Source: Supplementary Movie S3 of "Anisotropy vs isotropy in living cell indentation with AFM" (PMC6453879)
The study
The authors combine an atomic force microscope (AFM) with a spinning disk confocal microscope to watch living adherent cells (NIH 3T3 fibroblasts and MDA-MB-231 breast cancer cells) while a spherical probe presses on them, and ask how the cell surface and cytoskeleton deform.

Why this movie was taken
It shows the plasma membrane of live MDA-MB-231 cells during indentation. Single greyscale panel; the signal is CellMask Orange, a plasma membrane stain. One fixed confocal plane is recorded throughout (no z-stack), 100x oil objective. A bead of 5 µm diameter on an AFM cantilever starts above a cell and is lowered onto it slowly (piezo speed 50 nm/s for this protocol); the maximum indentation reached is 2000 nm at 3.5 nN. The bead is not labelled in the frames shown, and the text does not say which cell is pressed. 279 frames; printed clock 00:00 to 00:50, probably min:s. Scale bar 10 µm.

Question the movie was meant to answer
How does the membrane signal in the focal plane change while the bead presses on a cell, and what shape does any change have?

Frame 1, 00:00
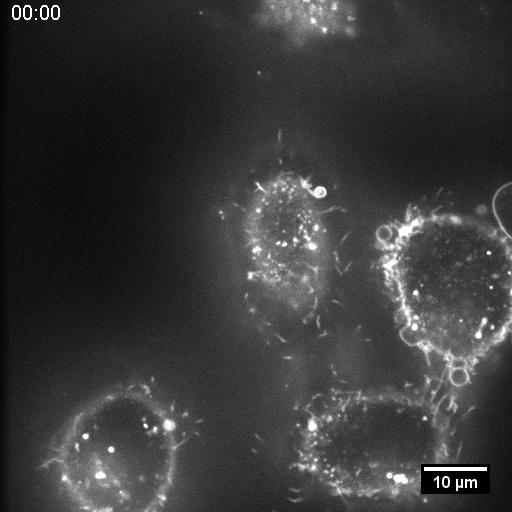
These MDA-MB-231 breast cancer cells are each enclosed by a plasma membrane tethered to a thin actomyosin cortex, which CellMask Orange does not show. In other work, that cortex supplies most of the surface tension resisting slow, shallow pressing, while folds and microvilli hold spare membrane that lets the surface change shape without stretching the bilayer much. The experiment will ask how this surface yields to a 5 µm bead: as a local dimple that follows the bead, or as a broader or lopsided deformation steered by the cytoskeleton beneath.

The cells appear to be at rest, with no bead-shaped imprint in any of them. The single plane crosses three cells through their bodies, so their membranes form rims around dim cytoplasm. The central cell instead has a patchy, hazy surface with a broken outline, so the plane probably grazes its upper membrane, where a descending bead would register early; it is a plausible target. Short, thin protrusions around the cells are probably microvilli or filopodia cut by the plane. The hollow rings on the right-hand cell look like blebs, where membrane has lifted off the cortex, and the central cell carries a smaller one on a stalk. Bright puncta inside the cell outlines are probably endosomes carrying internalised dye, though some over the central cell could be surface folds.

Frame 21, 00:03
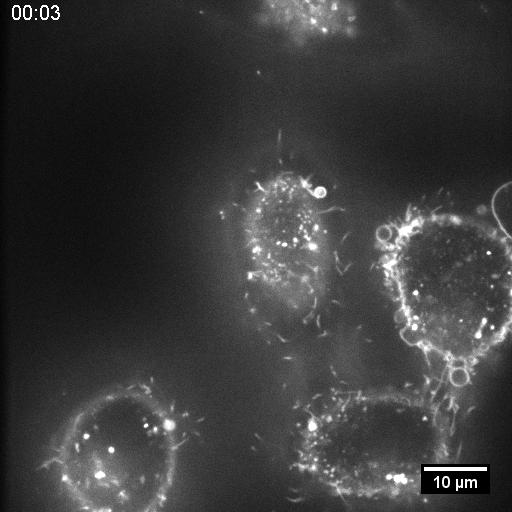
The probe is probably arriving over the central cell, whose surface still holds its resting shape: no dimple, dark disc or ring has opened. From about 00:02 a diffuse glow grows, strongest over this cell's middle and extending into cell-free medium beside it, while the right-hand neighbour brightens by less than 1%. Light scattered by a bead and cantilever coming down here would do that, which strengthens this cell as the likely target; the glow is not new membrane. First contact could still go unseen in this plane, because at 50 nm/s, if the clock is real time, the piezo travels only about 150 nm in three seconds.

The cell's own changes are fine and local. Some thin protrusions and faint folds look slightly altered, probably flexible microvilli or filopodia swaying through the plane. The bright puncta barely move, including a close pair near the cell's middle, as expected of endosomes confined by crowded cytoplasm or folds held by the cortex. The blebs, including the stalked one, show no clear change over this short time. This gives a baseline for judging any later indentation.

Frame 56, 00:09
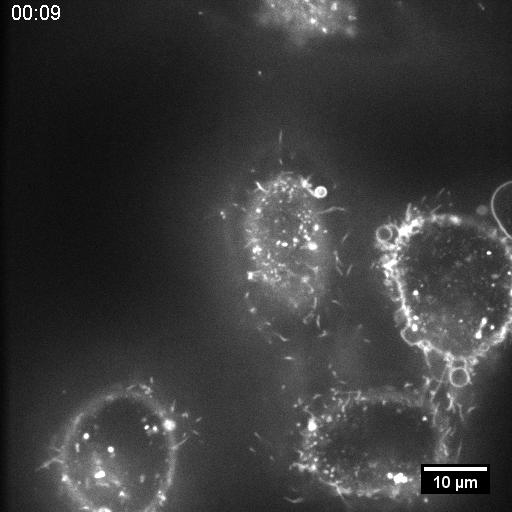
The central cell still shows no resolved dent. Its surface haze has no clear-edged disc or ring, and the bright puncta keep almost the same spacing. The glow that grew over it levels off soon after 00:04, as if the probe had stopped its quick approach and begun a slower descent. If a bead were already pushing this surface down and outward by much, it should displace or spread these markers, so any load is absent or too shallow to register in this plane.

The central surface is quiet but not frozen: faint fibres on its flank shift slightly, while the forked protrusion at its edge stays forked. Thermal bending or actin-driven swaying of microvilli or filopodia would explain this without indentation. The stalked vesicle keeps its size.

The unpressed right-hand neighbour is doing something different. A bleb on its edge facing the space between cells is sinking back, its height falling from about 1.35 to 1.2 µm. In other work blebs retract over one to two minutes, probably as a new actin cortex forms under the membrane and myosin contracts it (PMC4632591); the stain used here cannot show that cortex.

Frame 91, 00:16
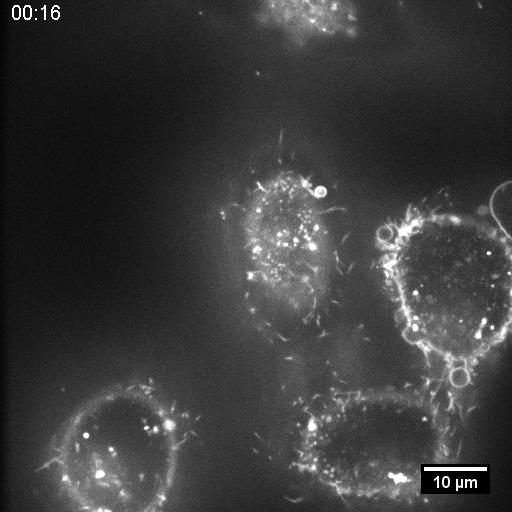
The central cell is showing the first sign of its upper surface being lowered. Late in this interval, from about 00:13, two bright puncta come into focus near its middle, beside the pair that was already there and where only a faint spot had been, and the surrounding haze thickens into part of the dim central area. If the bead is pressing here, it would push the apical membrane, with its folds and the endosomes just beneath, down into the fixed plane.

The evidence remains limited, because endosomes moving vertically along microtubules could also enter focus, and the older puncta nearby keep almost the same spacing. No disc or ring has formed, so any deformation is still shallow and local. The neighbours' rims hold steady, arguing against a whole-field focus shift. The right-hand neighbour's bleb keeps sinking slowly, to about 1.1 µm, at much the same pace as before this change, so its retraction does not look like a response to the probe.

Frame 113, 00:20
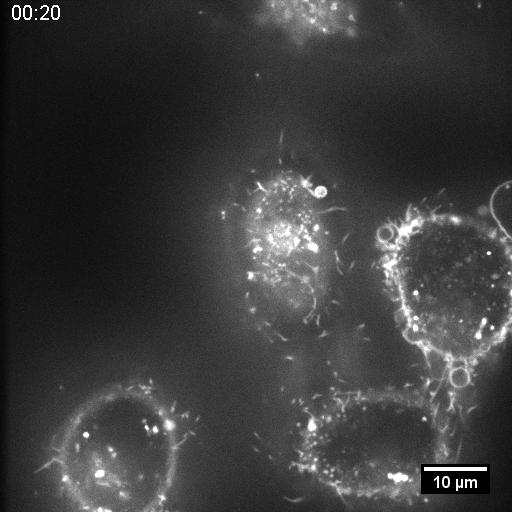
The bead is now very probably pushing the central cell's upper surface down through the focal plane. Over these four seconds the few puncta near its middle are joined, then overtaken, by a continuous bright patch, which grows from about 3.5 µm across at 00:18 to about 5 µm at 00:20. That size fits the cap of membrane beneath a 5 µm sphere. The change stays within this one cell while the neighbours' rims hold, which strengthens the earlier reading of indentation.

The patch's centre is brightest at about 00:18-00:19 and has already begun to dim by 00:20, although its edge keeps brightening. The floor of the dimple has therefore probably started to pass below the plane; deeper pressing should open a ring with a dark centre. The ragged, clumpy texture suggests compressed folds, microvilli and endosomes. Puncta beyond its edge mostly keep their places, so lateral displacement is still small. Endosome clustering alone would not readily produce such a broad sheet of signal.

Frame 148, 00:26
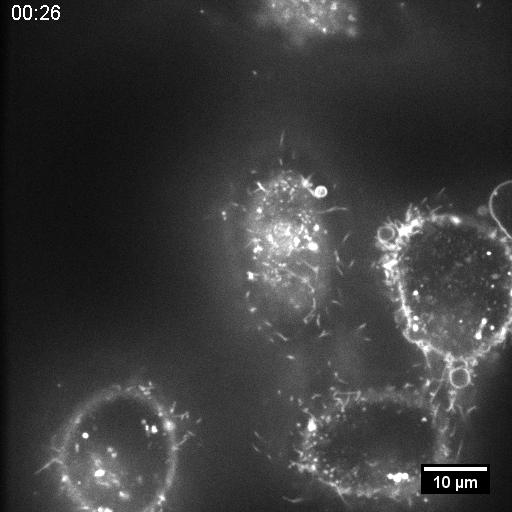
The bead has pushed the central cell's surface through the focal plane, then begun to withdraw, with the membrane following it back. The filled patch hollows out within a second or two and by 00:23 is a nearly round ring, about 5.5 µm across at the crest of its wall, around a dark core about 4 µm wide. The core is probably the unlabelled bead, and the wall the dimple's side cut edge-on. The ring turns round without a pause, narrows and refills by 00:26.

Opening and closing take equal times, as expected if cortex and cytoplasm spring back almost elastically. The ring's long axis exceeds its short one by only about a fifth, so in this plane the dimple is roughly isotropic. The surface is lowered beyond the ring too: signal rises out to 5-6 µm from the centre, but not farther. A few puncta next to the wall appear pushed outward by at most about 0.4 µm; most beyond 5.5 µm move 0.15 µm or less.

A core this wide, if it hugs the bead, puts the floor about 1 µm below the plane, too much for about five seconds at 50 nm/s. Either the printed clock or the stated speed does not apply here, or the dimple is wider than the contact.

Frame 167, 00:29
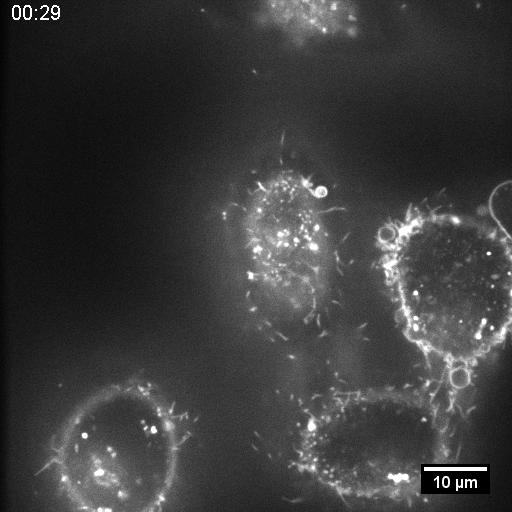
The central cell's surface is rising back out of the focal plane as the bead withdraws, retracing the steps of loading in reverse. The continuous membrane patch persists through 00:27, contracts to its brightest around 00:28, and by 00:29 leaves a handful of separate bright puncta over dim haze, much like those seen around 00:16. The floor of the dimple has therefore probably lifted above this plane, while structures just beneath it, likely endosomes or compressed folds, are the last to leave.

The unloading sequence mirrors loading about the 00:23 ring to within roughly 0.3 s at matching brightness, strong support for a mostly elastic rebound of cortex and cytoplasm with little visible lag. Two of the remaining puncta are the pair present since the start; the other two came in with the press and now fade, which suggests that unloading is nearly but not fully finished. Flanking puncta have hardly moved, so the surface has not been visibly dragged sideways, and no tear or new bleb appears at the site. The neighbours' rims are steady, while the right-hand neighbour's bleb continues its own retraction.

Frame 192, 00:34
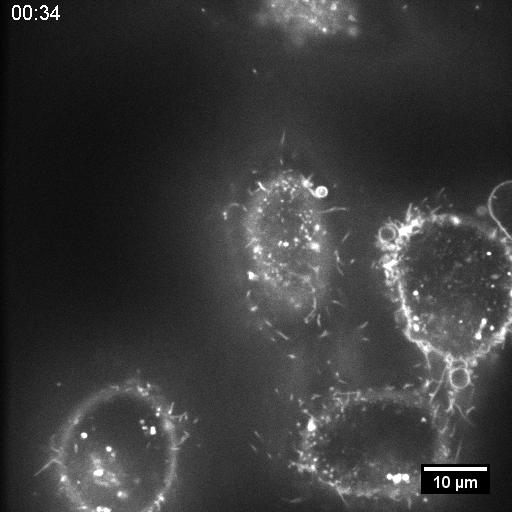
The central cell's surface has nearly finished springing back, with recovery fast at first and then levelling off. The last membrane fragments over the former dimple dim and drop out by about 00:32, uncovering dim cytoplasm. After that the site changes only slowly, so the bead has probably stopped loading this surface, though the frames cannot show whether it has detached.

The two puncta that entered focus with the press fade away, while the close pair that was there before it remains in almost the same place. The added puncta therefore behaved as structures carried down and up with the surface, whereas the pair, if endosomes, sat at this depth all along and returned to its position after being hidden beneath the dimple. Flanking puncta keep their spacing and the stalked vesicle its size, so no lasting sideways distortion or cortical detachment is visible. A flank protrusion resolves into a thin arch, in line with the swaying seen before loading.

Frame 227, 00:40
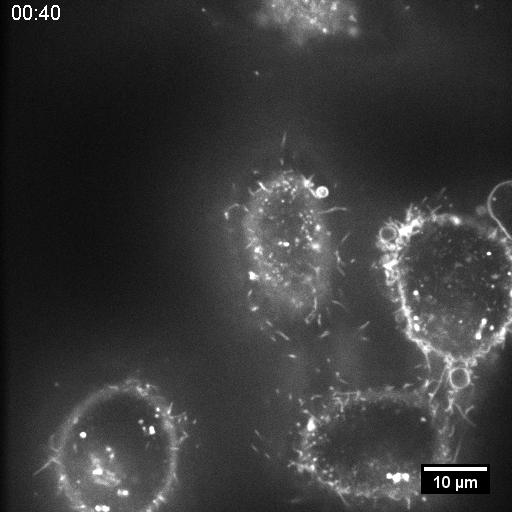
The central cell has settled after the press: its surface stays out of the focal plane over the former dimple, and no patch or ring returns. Recovery is fast but has a faint tail. Over these six seconds the haze around the site dims by a further tenth or so and some flanking puncta fade. This could be slow viscous relaxation, or the surface being drawn up by an adhering, still-rising bead; less scattered light from the receding probe, a slight focus drift and bleaching would contribute. The lowest unpressed neighbour also dims, though less, so the tail is not clearly a response to pressing.

The close pair of puncta near the site, present since before loading, keeps its place and brightness. It fits endosomes held by the cytoskeleton or crowded cytoplasm and left where they were by the press. Flanking puncta keep their arrangement, and the arched protrusion and stalked vesicle persist, so the membrane shows no delayed blebbing or rupture. In the right-hand neighbour the retracting bleb is now down to about 0.5 µm, roughly a third of its starting height.

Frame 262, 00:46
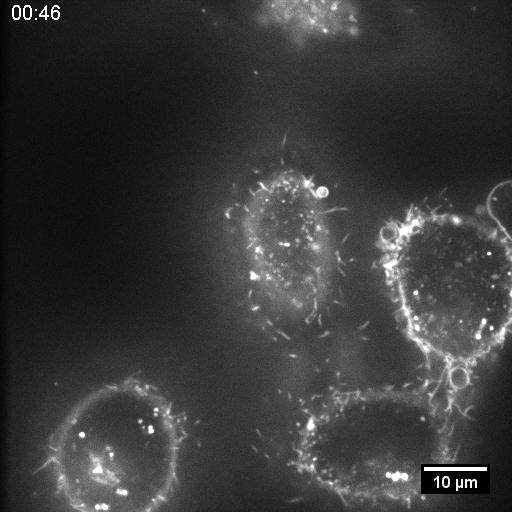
The central cell stays in its recovered state: no patch or ring returns over the former dimple, and the surrounding puncta keep their arrangement. The slow dimming of its interior levels off by about 00:44, at about the time that the light scattered into the cell-free medium also stops falling. That timing suggests that some of the tail was light from a probe still moving away, rather than the cell itself creeping. A shallow residual dent above the plane would still be missed.

The close pair of puncta stays put, its smaller member dimmer, which suits vesicles held in crowded cytoplasm and drifting a little in depth. In the unpressed neighbours a few bright puncta shift relative to one another, probably endosomes moving on their own, so such rearrangement needs no bead.

The arched protrusion on the central cell's flank now appears broken into segments, probably because part has swayed out of the plane. The stalked vesicle holds its size. The right-hand neighbour's bleb has almost flattened into the cell edge, consistent with its membrane being drawn back onto the cell's cortex.

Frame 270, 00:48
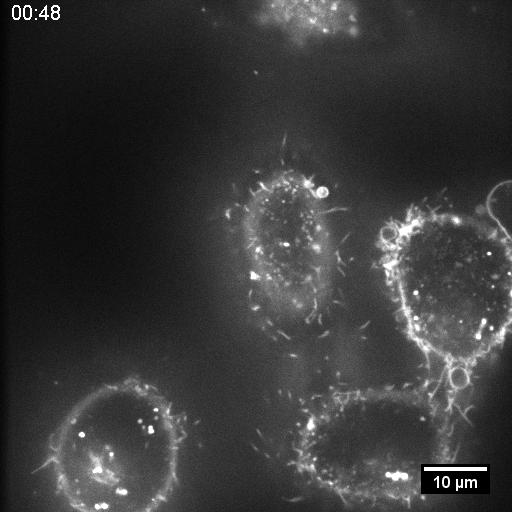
The probe has probably been lifted clear of the central cell, whose membrane shows no response to it. Between about 00:47 and 00:48 the cell's interior darkens within a second, but the cell-free medium beside it darkens too while the right-hand neighbour hardly changes. This reverses, in place and size, the glow that appeared before pressing, so it reports loss of light scattered by the bead and cantilever, not membrane leaving the plane or late relaxation. No patch or ring opens, and no tether or new bleb is seen at the site, so any adhesion to the bead broke without visible damage in this plane.

The smaller member of the close pair looks fainter, but much of that loss coincides with the vanishing glow, and its larger partner is too bright on display to reveal a similar change. The difference therefore says little about whether they are separate endosomes. The arched protrusion on the flank has lost more of its visible span but keeps its bright end, consistent with a flexible protrusion swaying out of the plane. The stalked vesicle keeps its diameter.

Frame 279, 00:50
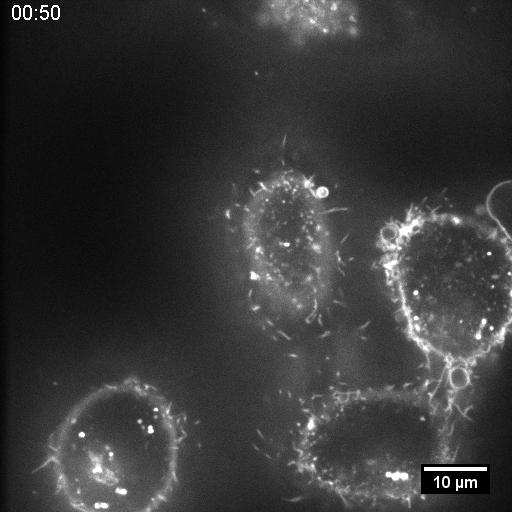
The central cell ends the movie in its recovered state. No patch or ring returns over the former dimple, the surrounding puncta stay in place, and the interior's brightness is flat over these last two seconds, so no late relaxation phase is evident.

The arched protrusion on its flank remains broken, with a bright end and separate short segments, as expected if its middle now lies outside the plane; the frames cannot show whether it is still continuous. The close pair of puncta is unchanged, its smaller member still faint. The stalked vesicle keeps its size, so pressing has produced no visible cortical detachment.

Overall, this cell's membrane went from puncta to patch to a nearly round ring and back, with flanking puncta barely displaced. That fits a largely reversible dimple, centred on the bead, somewhat wider than it and roughly isotropic in this plane. The unpressed right-hand neighbour meanwhile drew one bleb back into its edge, at a pace that did not visibly follow the press. A single membrane-stained plane cannot reveal the dimple's vertical profile or how the actin cortex beneath deformed.

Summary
Each cell's plasma membrane overlies an actomyosin cortex and soft cytoplasm; in other work cortical tension dominates resistance to shallow indentation of spread cells, while folds supply spare membrane (PMC3728925). Here the fixed plane grazes the central cell's upper surface, which makes that cell sensitive to downward displacement. A glow centred over it appears at 00:02-00:04 and vanishes at 00:47-00:48; it is probably light scattered by the arriving and departing probe. From about 00:13 extra puncta enter focus beside a pair present from the start, and by 00:18-00:20 a bright patch forms. It opens into a ring at 00:23, refills by 00:26, breaks into puncta by 00:29 and is gone by about 00:32. The membrane dimple thus appears and disappears largely reversibly; the pre-existing pair stays.

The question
The membrane signal goes from puncta to a filled patch, then a nearly round ring about 5.5 µm across (dark core about 4 µm), then back in reverse order. This fits the dimple's floor entering the plane, its wall being cut side-on as the floor passes below, and the surface rising again. Unloading mirrors loading to within about 0.3 s at matching brightness, so little lag is visible. Signal rises out to 5-6 µm from the centre, so the surface is lowered somewhat beyond the bead, but puncta shift sideways by at most about 0.4 µm. The ring's long axis is about a fifth longer than its short one: roughly isotropic. The paper's companion actin movie shows what appears to be the same cells, and actin signal at the same site falls by more than half and returns, the loss reaching about 6 µm, so cortex and membrane probably go down together.

The movie answers the signal and lateral-shape question fairly clearly, but mechanics only partly. The bead is unseen, force is not shown, and one plane gives no depth profile. A floor about 1 µm deep reached in under five seconds implies about 0.2 µm/s, several times the stated 50 nm/s, so I would not derive rates from the printed clock.

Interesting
After release the central cell's interior is about 16% darker than at 00:00, compared with the probe's glow absent both times. One unpressed neighbour darkens by about 9%, the other two by 1-2%. Its surface may have ended higher, perhaps lifted by bead adhesion, but focus drift or bleaching could explain much of this. Confidence is low. Repeated z-stacks with force curves and an unpressed control would test it.

A bleb on the unpressed right-hand neighbour flattens steadily, from about 1.4 µm high to 0.3 µm, beginning before the press and without visibly responding to it. Its pace fits bleb retraction elsewhere, over one to two minutes (PMC4632591), if the clock is real time. I am confident about the flattening, not its cause. Imaging actin and myosin in that bleb would test cortex-driven retraction.

The stalked structure on the central cell instead keeps its size of nearly 2 µm, encloses smaller membrane structures, and in the actin movie a body at the same place is brightly filled. It is therefore unlikely to be a freshly inflated, actin-poor bleb; a stable bud or migrasome-like vesicle is possible, since migrasomes can reach several micrometres (PMC9950420). Confidence is low to moderate. Tetraspanin-4 imaging would separate these.

Puncta in the unpressed lower-left cell rearrange, one spot having resolved into two by 00:16, while many in the right-hand cell stay put. Endosome motility or vertical position may differ between cells. I am confident about the difference, not its cause. Volumetric tracking of Rab5 or Rab7, with and without nocodazole, would test it.

